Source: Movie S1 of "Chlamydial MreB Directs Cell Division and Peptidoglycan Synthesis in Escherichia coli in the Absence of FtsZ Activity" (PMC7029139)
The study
Chlamydia lacks FtsZ, the division protein used by nearly all bacteria, but has the actin homologue MreB and its partner RodZ. Because Chlamydia grows only inside host cells, the authors use E. coli as a surrogate. They express the chlamydial genes in it and examine cell shape, growth, division and cell wall synthesis.

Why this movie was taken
It is part of the complementation tests. The strain is E. coli MG1655 with its own mreB deleted (ΔmreB::kan), carrying chlamydial mreB and rodZ on the arabinose-inducible plasmid pBAD33; the complemented strains were grown with basal expression (no inducer). The cells' own FtsZ is still present and functional. Exponentially growing cells were placed on an LB soft agar pad (0.7% agar) at 37 °C and filmed by time-lapse light microscopy. Single greyscale panel, apparently transmitted light, with no fluorescent marker. The printed clock (top right) is in minutes, 000 to 240. No scale bar.

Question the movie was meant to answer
What shape do cells of this strain have, and what happens to individual cells on the pad over time?

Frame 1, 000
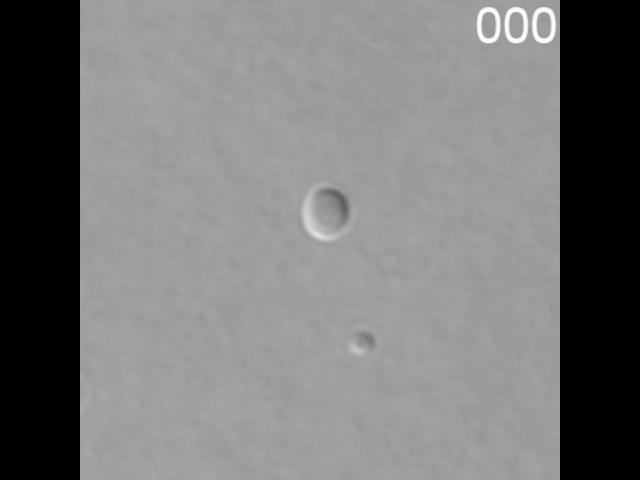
An *E. coli* cell normally keeps its rod shape because MreB filaments, anchored in the inner membrane by RodZ, direct the Rod complex (including the synthases RodA and PBP2) to insert peptidoglycan around the side wall, so the cell lengthens at constant width. FtsZ then assembles a midcell ring that recruits the septal wall machinery. From other work, cells without MreB become wide and round, and in rich medium they often fail to divide, probably because a normal supply of FtsZ struggles to close a ring around so large a circumference. Here the native mreB is gone, and chlamydial MreB and RodZ are present only at basal plasmid expression. The test is whether they can stand in to restore rod shape, or support growth and division without it.

At the start the main cell is not a rod. It is a broad ovoid, only about 1.2 times longer than wide, so directed side-wall elongation is evidently not maintaining a cylinder. Its outline is smooth and unbroken, with no constriction, so no division is visibly under way. The much smaller round body nearby could be a minicell, a small cell or a remnant of a lysed one. A single frame cannot show whether either is growing; enlargement or furrowing would.

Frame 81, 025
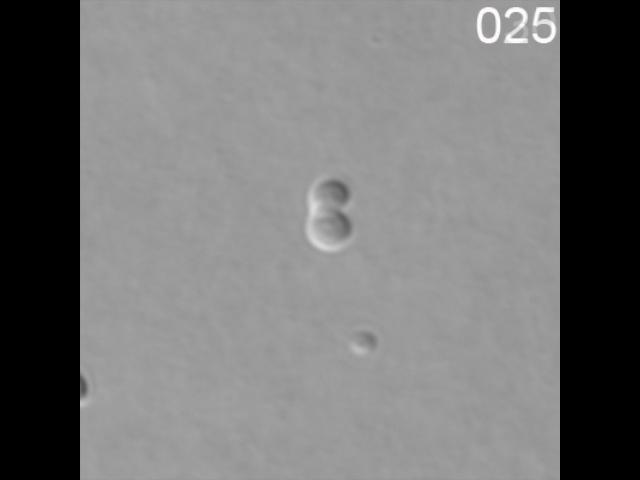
The round cell is dividing, so the division machinery can work here without a rod-shaped template. A notch appears on one flank by about minute 5–10 and deepens steadily, while the opposite flank stays nearly smooth until about minute 20. By 25 that side has also pinched in, leaving two rounded lobes of unequal size still joined at a waist. The shading could exaggerate the early asymmetry, but the outline supports it. In other spheroidal *E. coli*, FtsZ can form arcs instead of closed rings [PMC4429545]; an incomplete ring that later extended around the cell is a likely explanation here.

The cell also grows, its long axis increasing by about 30% while its greatest width stays unchanged. Much of this lengthening probably comes from septal peptidoglycan shaping new poles, since the growth runs across the furrow and no cylinder forms. Chlamydial MreB and RodZ may be helping division, but this movie alone cannot separate their contribution from that of native FtsZ. The small round body has not grown, which favours a minicell or remnant.

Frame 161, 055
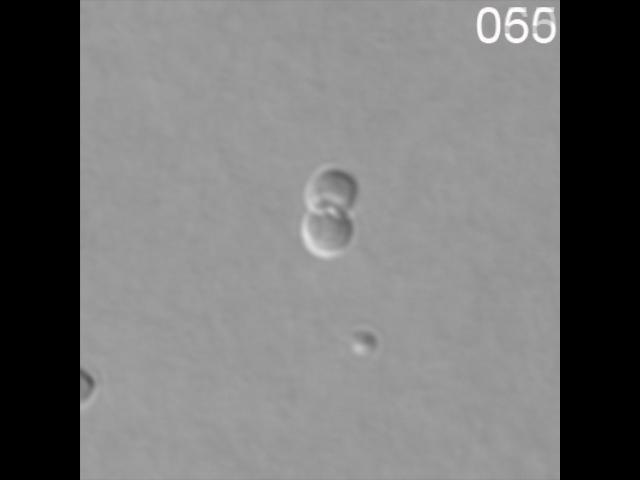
The septum closes, or nearly so, and the two daughters keep growing as spheres. The waist sharpens to a cleft by about minute 35, and from about 40 a lens-shaped double contour spans the junction. That fits two newly rounded poles overlapping slightly, although outlines alone cannot show whether the cytoplasms have separated. The daughters remain attached or pressed together.

Each daughter widens as well as lengthens, and the larger one is almost perfectly round by minute 50, so new wall is being added without a fixed diameter. This is what dispersed peptidoglycan insertion would produce, and it argues against Rod-complex guidance having been restored. Both enlarge in projected area by about a third between minutes 25 and 50. The smaller one therefore grows in proportion, staying about 15% smaller than its sister, which shows that the unequal first division did not produce a minicell.

Around minutes 50–55 the boundary becomes kinked. The daughters may be pushing across each other, or new furrows may be starting on the faces where they meet; no notch is yet clear on either outer edge. The small isolated body still does not grow.

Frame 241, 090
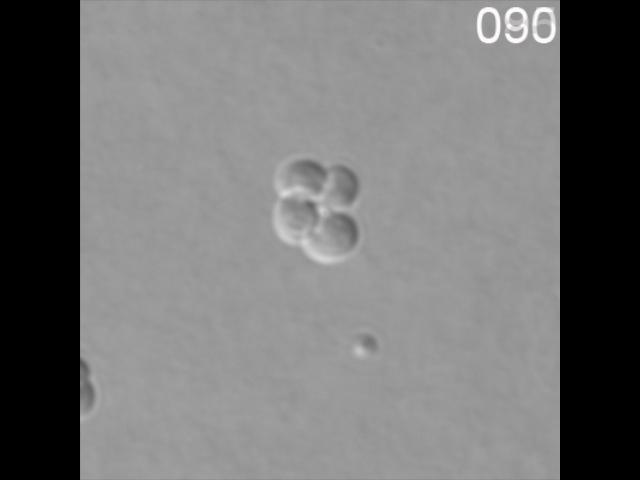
Both daughters divide again, so the first division was not a one-off and growth continues without a rod. The lower daughter folds inward on the side facing its sister at about minute 65 and is two-lobed by 70. Its sister also folds on its inner face, stays smooth on its outer flank until about minute 75–80, then splits into unequal lobes by minute 85. The kinked boundary of minutes 50–55 was probably the start of these furrows. One-sided furrowing has recurred, again consistent with an incomplete FtsZ arc, and in both cells it is deepest on the face left by the previous septum.

The new planes lie roughly crosswise to the first, giving a compact group of four instead of a chain, though crowding may have tilted the lower pair. In spherical *rodA* mutants planes also alternate, and Min is thought to set this by oscillating parallel to the growing septum, along the daughters' new long axis, so that the next ring or arc forms at its midpoint [PMC4429545]. Furrow onsets are about 45–60 minutes apart, slower than typical wild-type cycles in LB. Growth seems to quicken, the covered area nearly doubling between minutes 55 and 90, although part of that is overlapping cells sliding apart. A separate cell at the edge of view is also constricting by minute 90, while the small body still does not grow.

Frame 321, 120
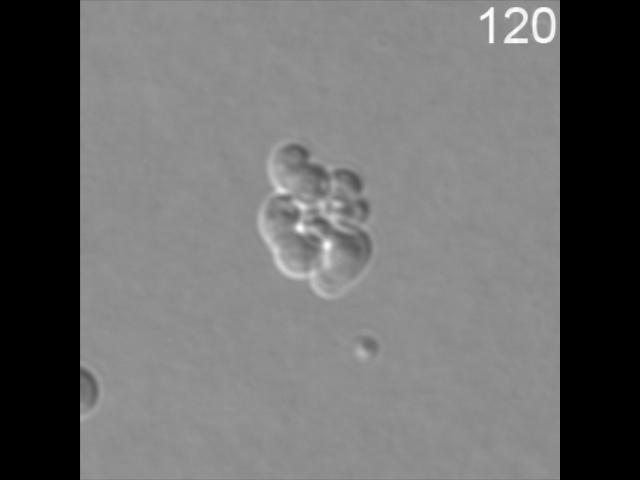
The four cells enter a third round of division, each furrowing on its own schedule. The lower-right cell develops a cleft on its inner face from about minute 95–100 and bends into a heart shape by 115. Its left neighbour and the uppermost cell become clearly two-lobed by 115–120, while their opposite flanks stay smooth or barely indented. One-sided ingression has therefore persisted, still consistent with incomplete FtsZ arcs. The uppermost cell cuts in from an exposed flank, so pressure from neighbours is not needed to start a furrow.

The left cell again divides roughly crosswise to its previous plane. The uppermost cell does not: its two lobes line up roughly with its former sister, so this division runs closer to parallel with the last. Alternation is therefore a tendency here, not a rule, unless the cell rolled on the pad between divisions.

The smallest cell splits into still smaller lobes, beginning at about minute 95, and little bodies appear in the crowded centre. Poor septum placement, perhaps from Min or nucleoid cues misaligned in round cells, could produce these, but minicells, overlapping lobes and debris cannot be told apart here. The larger cells keep enlarging, and none becomes a rod. The edge cell now shows only one lobe, having probably shifted partly out of view, so its division is unresolved.

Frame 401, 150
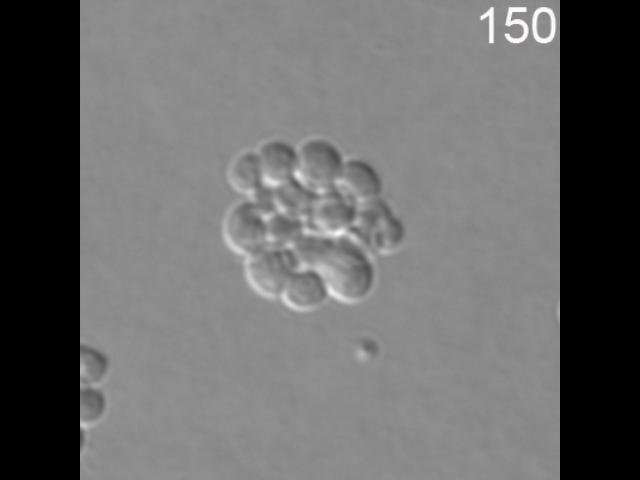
The cells complete the third round of division, and some are already in a fourth, so growth and division continue without a rod forming. The uppermost pair and the left pair separate into distinct round cells by about minute 125. The lower-left daughter then rounds up, notches on its inner face by 140, pinches on the outer side by 145 and is two-lobed by 150. The upper-left cell splits over 145–150. These lineages furrow again after roughly 25–30 minutes, faster than before, perhaps because growth has sped up or because large round cells hold several chromosome copies that can be shared out quickly.

The heart-shaped lower-right cell also appears to divide. A boundary deepens across it from about minute 130, and by 140 its upper lobe looks like a separate crescent, squeezed between neighbours. The remaining lobe is broad and bent, concave on the face toward its lower neighbour, more likely an early one-sided furrow than a restored rod.

Rounded cells now fill the centre, so the little bodies there were probably not all minicells or debris, though crowding prevents tracking. The edge lineage has also divided, showing at least two round cells, so this behaviour is not peculiar to one founder. The isolated small body remains inert.

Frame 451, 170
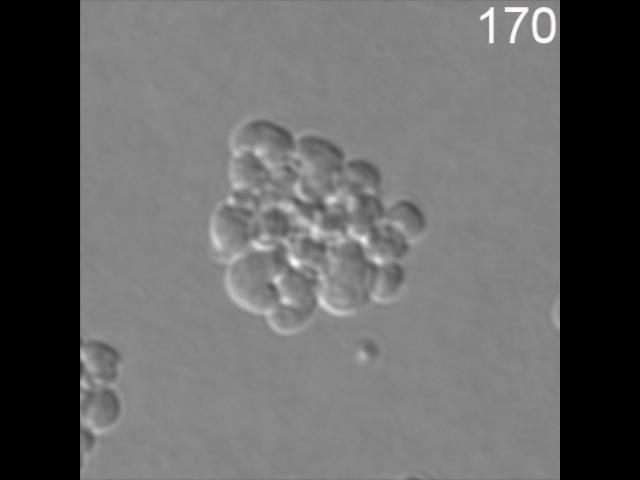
The lineages keep growing and dividing as spheres, but they are drifting further out of step and becoming more unequal in size. The upper-left cell swells from 150 to 165, then by 170 folds on its inner face while its outer flank stays smooth, another furrow cutting in from one side. In the lower-left pair, one lobe becomes one of the colony's broadest cells. Its sister extends outward and by 170 shows a waist of its own, roughly 20 minutes after the pair became two-lobed. That quick return fits a large parent passing on several chromosome copies, though crowding could help shape the waist.

The bent lower-right cell rounds off at its outer end by 155–160. It may have pinched off its inner arm, but neighbours hide that side. The rounded part then enlarges again, and its faint internal contours at 170 could mark a septum or an overlapping neighbour, so a further division stays unresolved. Separate round cells emerge on the right flank, probably pushed outward by growth within the cluster. The upper edge-lineage cell is also notched by 170. No cell becomes a rod or visibly lyses.

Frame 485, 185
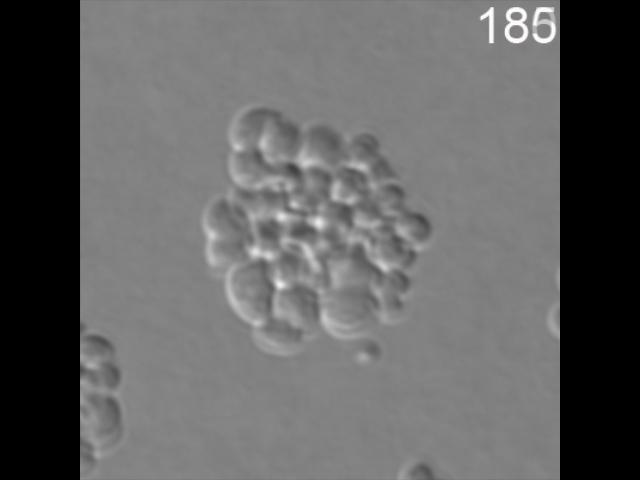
The cells keep dividing, and several furrows already under way now resolve into separate lobes. The upper-left cell's inward fold crosses it by about minute 175–180, leaving two rounded daughters. The waisted lower-left sister is two bodies by 175, the outer one displaced away from the colony. The left-flank cell notches on its exposed side around 180 and is two-lobed by 185, so this furrow forms within minutes.

The broad lower-right cell is now constricting: shoulders appear on its sides and a transverse boundary persists from about 175. This supports a true division over overlap alone, though its septum may still be open. Smaller cells on the right flank and in the edge lineage also become two-lobed, so division is not limited to unusually large cells.

The broad lower-left cell narrows to a half-moon, probably flattened by its neighbours, although an inner lobe may have split off. No rods or clear lysis appear.

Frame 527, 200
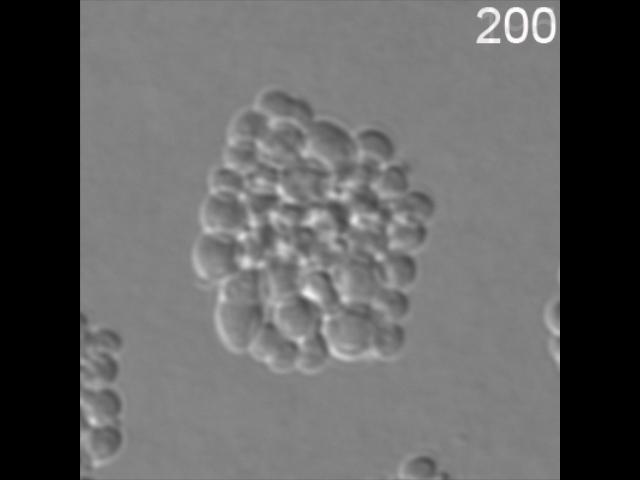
The cells keep growing and completing divisions, and the colony spreads as their enlarging bodies push one another outward. The flattened lower-left cell stays smooth until about minute 195, then by 200 a transverse boundary and a slight outer notch mark off a small upper lobe from a much larger lower one. This is probably an off-centre septum, although a neighbour sliding beneath could add to the contour. Unequal division of this kind would sustain the wide range of sizes.

The broad lower-right cell's transverse boundary deepens into clefts from the sides, and by 195–200 it has given two large round daughters of nearly equal size, one at the colony's edge and one just inside it. The outer lower-left daughter becomes two-lobed by 195–200, and one upper-left daughter, displaced outward by 190, is notched by 200. The left-flank daughters round up while still touching, and the large edge-lineage cell, briefly a stout capsule at 185, resolves into two by about 190.

The inert small body is lost from view as the colony reaches it near 195, so its fate is unknown. No rod forms and no cell visibly lyses.

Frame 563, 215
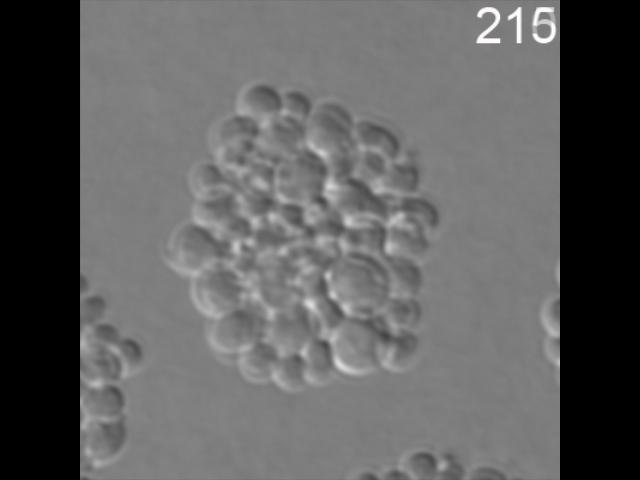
The cells keep growing and separating as spheres, with no rod emerging even now. The lower-left cell's off-centre boundary was a real division: its notch deepens by about minute 205, and the lobes are distinct by 210 and separately rounded by 215. The upper daughter now nearly matches its sister, so the earlier size difference probably reflected partial concealment by neighbours as well as unequal septation. The notched cell at the top of the colony resolves into one large and one small daughter, a clearer case of unequal division.

The two daughters of the broad lower-right cell swell side by side into the colony's widest cells, each gaining roughly a fifth in diameter since 200 and staying nearly round without a clear furrow. An unusually wide parent thus passes its width on, as expected when no Rod-complex guidance resets diameter between divisions. The double rim on the inner sister could come from an overlapping neighbour, so I do not call it a septum. The colony widens mostly toward its left side and lower end, with some cells probably overlapping in its centre. No lysis is evident.

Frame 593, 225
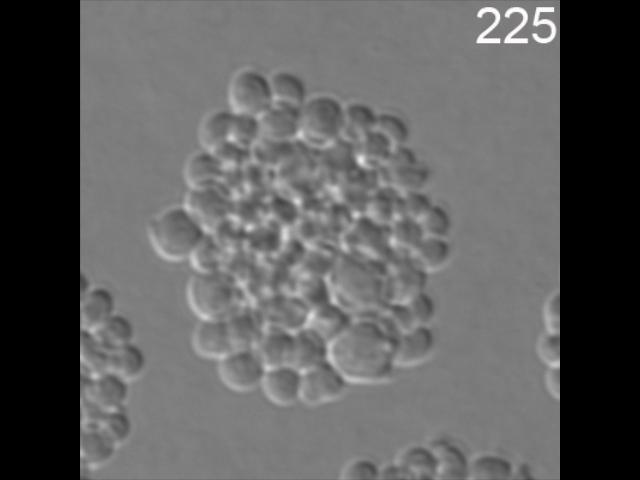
The cells keep dividing along the colony's flanks while the two large lower-right sisters grow without closing a furrow. By about minute 220 the bent cell at the upper right has resolved into two round bodies. The lower-left cell widens sideways, and by 225 both it and its inner neighbour are two-lobed. The curved right-flank cell also splits over 220–225. The smaller daughter at the top of the colony enlarges, so unequal division still yields a growing cell.

The outer of the two large sisters broadens and becomes somewhat angular where it meets its neighbours, as a round cell would under crowding. Its inner sister loses most of its double rim without splitting, which favours overlap over a septum. Their shared furrow began about 50 minutes ago, similar to the founder's own cycle but longer than the 25–30 minutes seen in other lineages around 110–150. They are therefore slow, not clearly blocked; FtsZ having to span so wide a circumference is one possible reason.

The left-flank cell is pushed outward, still round. The centre breaks into finer overlapping contours, probably from division and stacking together, so lineages there cannot be followed. No rod or clear lysis appears.

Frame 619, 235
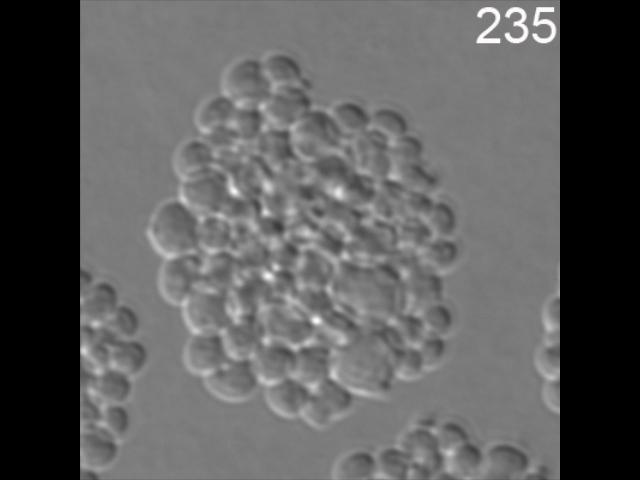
The cells keep growing and dividing as spheres, and the colony spreads partly because dividing cells in its interior shove their neighbours outward. The right-hand cell at the lower tip forms a cleft and is two-lobed by 235. A cell on the lower-right flank resolves into two small round bodies, while the cell at the lower left only widens, its furrow not yet visible.

The left-flank cell enlarges without splitting and is now flanked by a round cell that emerged beneath it, probably squeezed out of the crowded interior. The cells at the top are likewise pushed further from the centre.

The two large lower-right sisters still lack a clear furrow, and their flattened, angular contacts suggest that neighbours are deforming them. At about 60 minutes since their shared furrow began, they have now gone at least as long as any interval timed in the early generations. That fits division lagging behind growth in the widest cells, although why is not shown. The large cell near the top gains an oblique internal contour, either an early septum or an overlapping neighbour. No rod or clear lysis appears.

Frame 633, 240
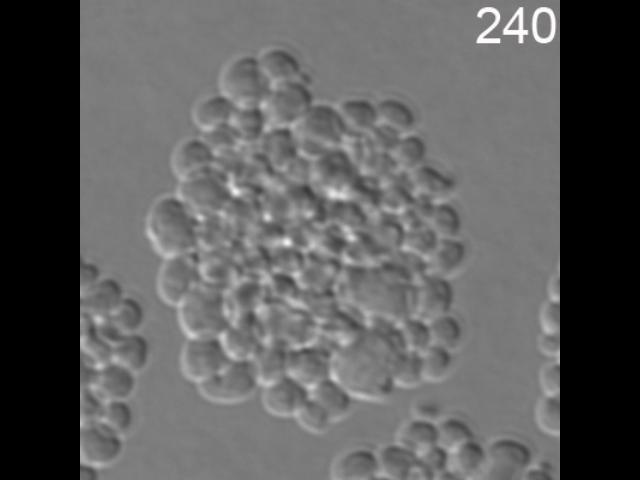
The cells are still growing and dividing as round cells at four hours. At the lower tip, the two-lobed cell's cleft deepens until its daughters are nearly separate, and small cells on the lower-right flank round up as they are pushed outward. The left-flank cell lengthens into an oval without a clear furrow, so its growth still precedes division. In the large cell near the top, the internal contour changes course and now curves across the lower part, which favours an overlapping neighbour over a fixed septum. One small cell on the upper-right flank, tapered since about minute 220, is drawn out with one straight side; its pointed, unequal ends suggest a misshapen or tilted cell more than a restored rod.

The two large lower-right sisters still show no furrow. Each is about 1.4 times wider than at 200, which for a sphere would mean well over a doubling in volume, so their growth has outrun division. Yet one founder has produced dozens of cells without clear rod restoration or lysis. Basal chlamydial MreB and RodZ therefore did not restore rod shape here, while growth and division persisted. They may support that division, probably through native FtsZ, but only a matched ΔmreB strain lacking them could show it.

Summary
In wild-type *E. coli*, MreB and RodZ guide side-wall synthesis to hold a constant width, while FtsZ organises the septum. In this strain the two tasks come apart: no cell is clearly restored to a rod, yet the cells grow and divide. The founder starts as a smooth ovoid (000), furrows first from one flank (5–10) and forms two lobes by 25. The daughters widen as well as lengthen, as expected if wall insertion is dispersed. They divide again roughly crosswise, giving a compact group of four by 90. A third round begins around 95–120, and some cells enter a fourth by 140–150, after which lineages fall out of step. The covered area doubles in about 60 minutes during the first hour and about 40 minutes over the next two. Unequal septation and uneven timing yield a wide range of sizes (170–215). By 240 the founder has produced dozens of round cells, which push one another outward and probably overlap in the centre. Two very broad sisters, born when one wide cell divided at 175–200, show no clear furrow. No lysis is evident.

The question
The movie answers clearly for shape and for what cells do over time. The cells are round to ovoid and of very unequal size (000, 170, 240). They grow and divide repeatedly (000–025, 090, 150, 215), though two large sisters lag (225–240). Neighbouring lineages at the field edges look alike, so this is not peculiar to one founder. Crowding hides the fate of central cells after about 150.

It answers complementation only partly. Rod shape was not restored at basal expression, but the movie cannot show whether chlamydial MreB and RodZ support growth or division. That needs matched ΔmreB controls, a check for suppressor mutations and protein measurements.

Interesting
1. Furrows often begin on one flank (5–20, 65–85, 95–120, 140, 170), and after the first division usually on the inner face, in the second round the one left by the previous septum. FtsZ may form arcs before closing a ring, as reported in other spheroidal *E. coli* [PMC4429545]. I am fairly confident of the asymmetry, though shading and tilt could exaggerate it, but unsure of the cause. Imaging fluorescent FtsZ, a septal wall label and tagged chlamydial MreB in 3D would test whether arcs lead the furrow.

2. Successive division planes are often roughly crosswise (025 versus 090, and the left cell by 120), as in spherical *rodA* mutants, where Min oscillation along the axis created by the last septum is thought to set the next plane [PMC4429545]. The uppermost cell at 115–125 is an exception, its lobes lining up roughly with its former sister. Confidence is moderate, because cells can roll. Labelled nucleoids and MinD, compared with *min* and *slmA* mutants, would test this.

3. Some cells refurrow within about 20–30 minutes (140–170), while the two broadest go about 65 minutes from one furrow onset without starting another and widen about 1.4-fold (200–240). Large cells may store chromosome copies and then divide in bursts, or FtsZ may be limiting at wide circumferences. The pattern is visible but rests on few cells, and its cause is uncertain. Lineage tracking in microchambers with a DNA label and modest extra FtsZ would distinguish these.

